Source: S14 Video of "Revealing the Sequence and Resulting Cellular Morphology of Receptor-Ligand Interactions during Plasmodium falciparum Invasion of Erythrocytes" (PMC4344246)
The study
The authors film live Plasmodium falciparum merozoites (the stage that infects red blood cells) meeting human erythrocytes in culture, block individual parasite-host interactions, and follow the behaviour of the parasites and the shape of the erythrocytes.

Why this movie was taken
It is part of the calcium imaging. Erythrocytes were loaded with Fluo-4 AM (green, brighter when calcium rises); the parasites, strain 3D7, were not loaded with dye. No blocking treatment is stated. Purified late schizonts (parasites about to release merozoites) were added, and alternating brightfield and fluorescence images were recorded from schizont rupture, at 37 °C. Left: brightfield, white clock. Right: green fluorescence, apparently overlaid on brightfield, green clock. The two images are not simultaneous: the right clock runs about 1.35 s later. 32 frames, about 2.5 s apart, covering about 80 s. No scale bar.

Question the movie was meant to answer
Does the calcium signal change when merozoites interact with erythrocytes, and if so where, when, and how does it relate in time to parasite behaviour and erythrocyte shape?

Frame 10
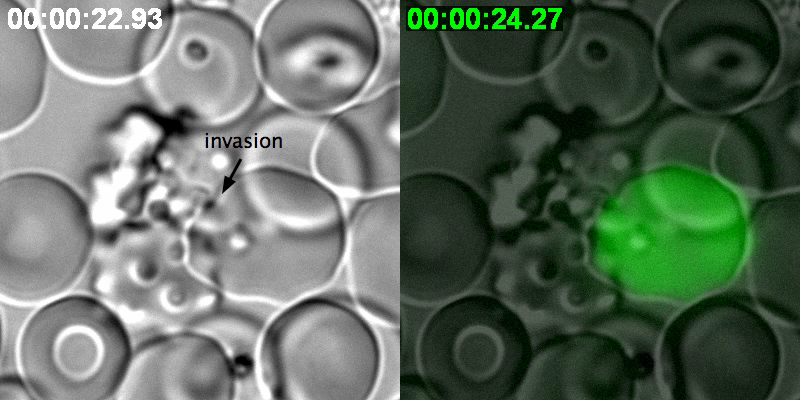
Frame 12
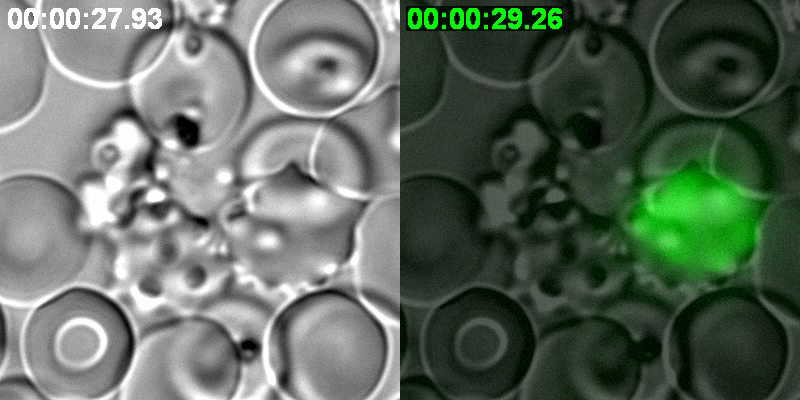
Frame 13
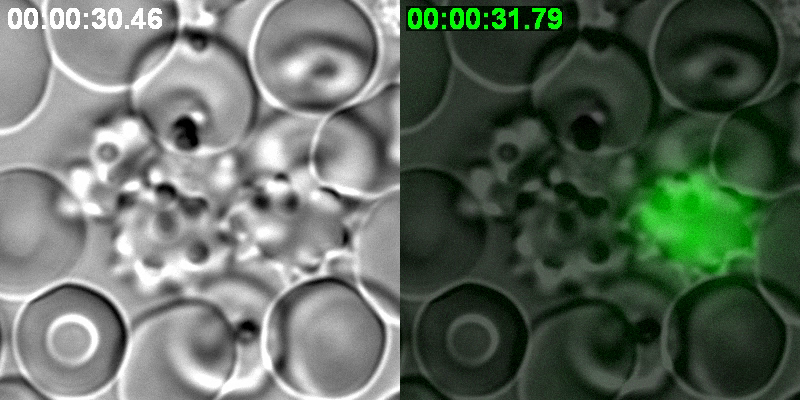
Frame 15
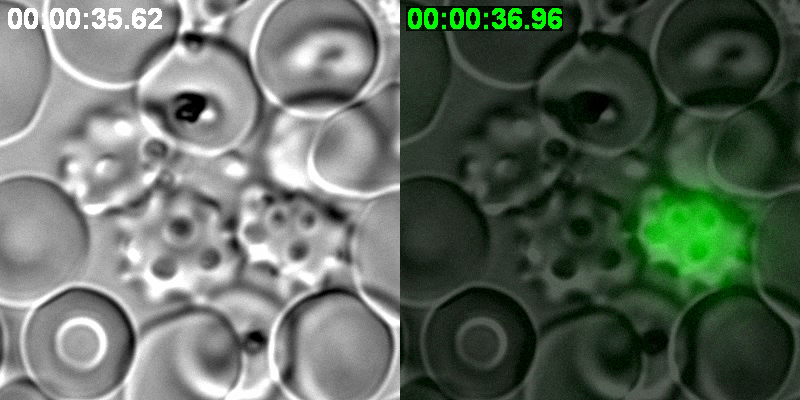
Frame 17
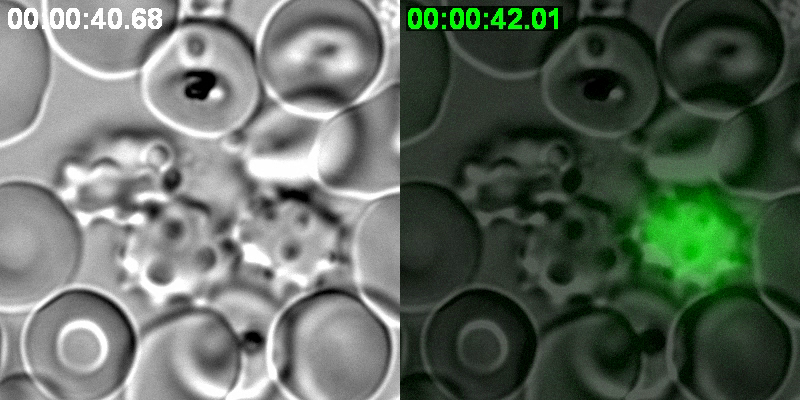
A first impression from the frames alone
A merozoite-sized round body stays at the host's edge after marked invasion, so entry may have stalled. After the marked invasion at 22.93 s, a small rounded body is still at the entry side at 25.48 s. A comparable ring-like body sits on that edge through the main crenation and is clearest at 35.62-38.15 s, when it looks wider than the dark spicules on the face. It then becomes hard to separate from the knobs. If this is the marked merozoite, the host took the full calcium rise and crenated while the parasite stayed outside or half in. Other work shows cytochalasin-blocked merozoites can trigger crenation, so this would be an untreated counterpart. The identity is inference: a spicule in profile or a second attached merozoite could look the same.

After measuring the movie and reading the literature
Round body at host's edge, identity unresolved
In this one film, a parasite-sized round body is seen at the red cell's edge for a few seconds after entry begins, but that is no longer than entry normally takes and it could equally be a surface spike, so there is no good sign that the parasite got stuck.

The first reader saw a merozoite-sized round body at the edge of an invaded red cell after the invasion label, and suggested that entry had stalled while the host took the full calcium rise and crenated. This is one event in one movie.

Two tests that would settle it are not available. Dye content fails as an identifier, and the film offers no labelled parasite, 3D view or later ring stage.

What is seen: at 25.48 s a ring sits in a notch at the entry edge. From 33 to 38 s a grey round body lies on the same side, 16-20 px wide, like the marked merozoite (18.6-19.9) and wider than two small spicules (10-12), though the central spicule reaches 20 px. The two sightings cannot be linked through the host's collapse.

Is a stall needed? The body is seen 10-15 s after the label, taken as the start of entry. The paper plots 3D7 internalisation at roughly 6-19 s (n=53). So presence at the edge is ordinary. After 43 s no round body of stable size remains. Blocked merozoites in S8 and S11 appear to stay visible by the crenated host.

What is the body? A host knob is my slight preference (0.45): it keeps its place relative to the central spicule, and small spicules remain there. But several measurements go against it. Its Fluo-4 ratio of 1.09-1.19 looked decisive beside the merozoite's 0.23-0.57, yet a bead over the host face, probably another merozoite, gives 1.10-1.32 in 6 of 6 frames. So the ratio rules out only a body clear of the host. Its narrowing depends on tracking direction, only 1 of 3 other host spicules narrowed, and it is as pale as the merozoite, unlike 3 of 3 spicules. A merozoite finishing normal entry is close behind (0.33). A second merozoite (0.10) and a stall (0.10) are less likely.

One measurement favours the unusual: crenation starts 2.5 s after the invasion label and 15.2 s after contact, earlier than the ranges plotted in Figs 1G and 4C. That shows early crenation in this cell, not failed entry. Why it was early is untested.

The biological idea is known. Crenation without entry is reported by the source under cytochalasin D and R1/RON2, and in unblocked control lines by PMC7644091, including 13/333 ejections. What would remain new is only its pairing with a host-wide calcium rise, for which this film gives no firm case. I score it low.

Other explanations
A. The marked merozoite completing entry at normal speed, or just inside or under the edge, and then lost from view: for, size, pale ring, timing within the 3D7 range, and overlap with dye is allowed since the bead control also shows no deficit; against, untracked link from frame 11 and spicules remaining at the same place. Probability 0.33.
B. Marked merozoite stalled outside or half in (first reader): for, size and side, and crenation began only 2.5 s after the invasion label and 15.2 s after contact, earlier than the plotted ranges (3D7 about 10 s or more after END of internalisation, Fig 1G; W2m contact to crenation about 27 s or more, Fig 4C), so crenation clearly did precede completed entry on the usual timing; against, no body of stable size remains after frame 18 and it is not outside the dye-filled outline. Probability 0.10.
C. A second merozoite: for, the bead on the host face in frames 6-12 has an unknown fate and others are nearby; against, no track joins it to the body. Probability 0.10.
D. Focus or overlay artefact: against, three consecutive raw brightfield frames. Probability 0.02.

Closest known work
Nearest: PMC7644091 (opened passages). Control (DMSO) P. falciparum lines: merozoites trigger echinocytosis yet fail to enter; Type B ejection 13/333 events, Type C deformation without internalisation (6.0% in PfMyoB-cKO DMSO). Same: crenation with failed entry and no blocker. Different: ejection came only after crenation; no calcium dye in the passages read. Left as new if a stall were real: only its pairing with a host-wide Fluo-4 rise, which S11 of the source already shows under R1.
PMC4344246 (opened; source): crenation without entry under cytD and RON2/R1.
PMC11441699 (opened passages): RON11-deficient merozoites stay attached, do not enter and cause echinocytosis.
PMC7723409, PMC8206130: search abstracts only.

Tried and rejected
Green minus red: rejected, the overlay is not additive inside the host (slope 0.55-0.76 versus 0.92-0.96 off it); a screen-blend model was used, with residual slope 0.04-0.18.
Fluo-4 as proof of a spicule: withdrawn. The S14 face bead gives 1.10-1.32 (bright brightfield may inflate all but frame 9). In S11, dark discs picked automatically on the flooded host also mostly show no deficit, but those parasites carry dye and the discs were not identified one by one, so it is not a clean control.
Narrowing as proof of a spicule: weakened, forward and backward tracks disagree at frames 17-18.
Narrowing of knobs in S8: by eye only, not measured.
Automatic apical-spot search after frame 9: not used, it picked other structures.

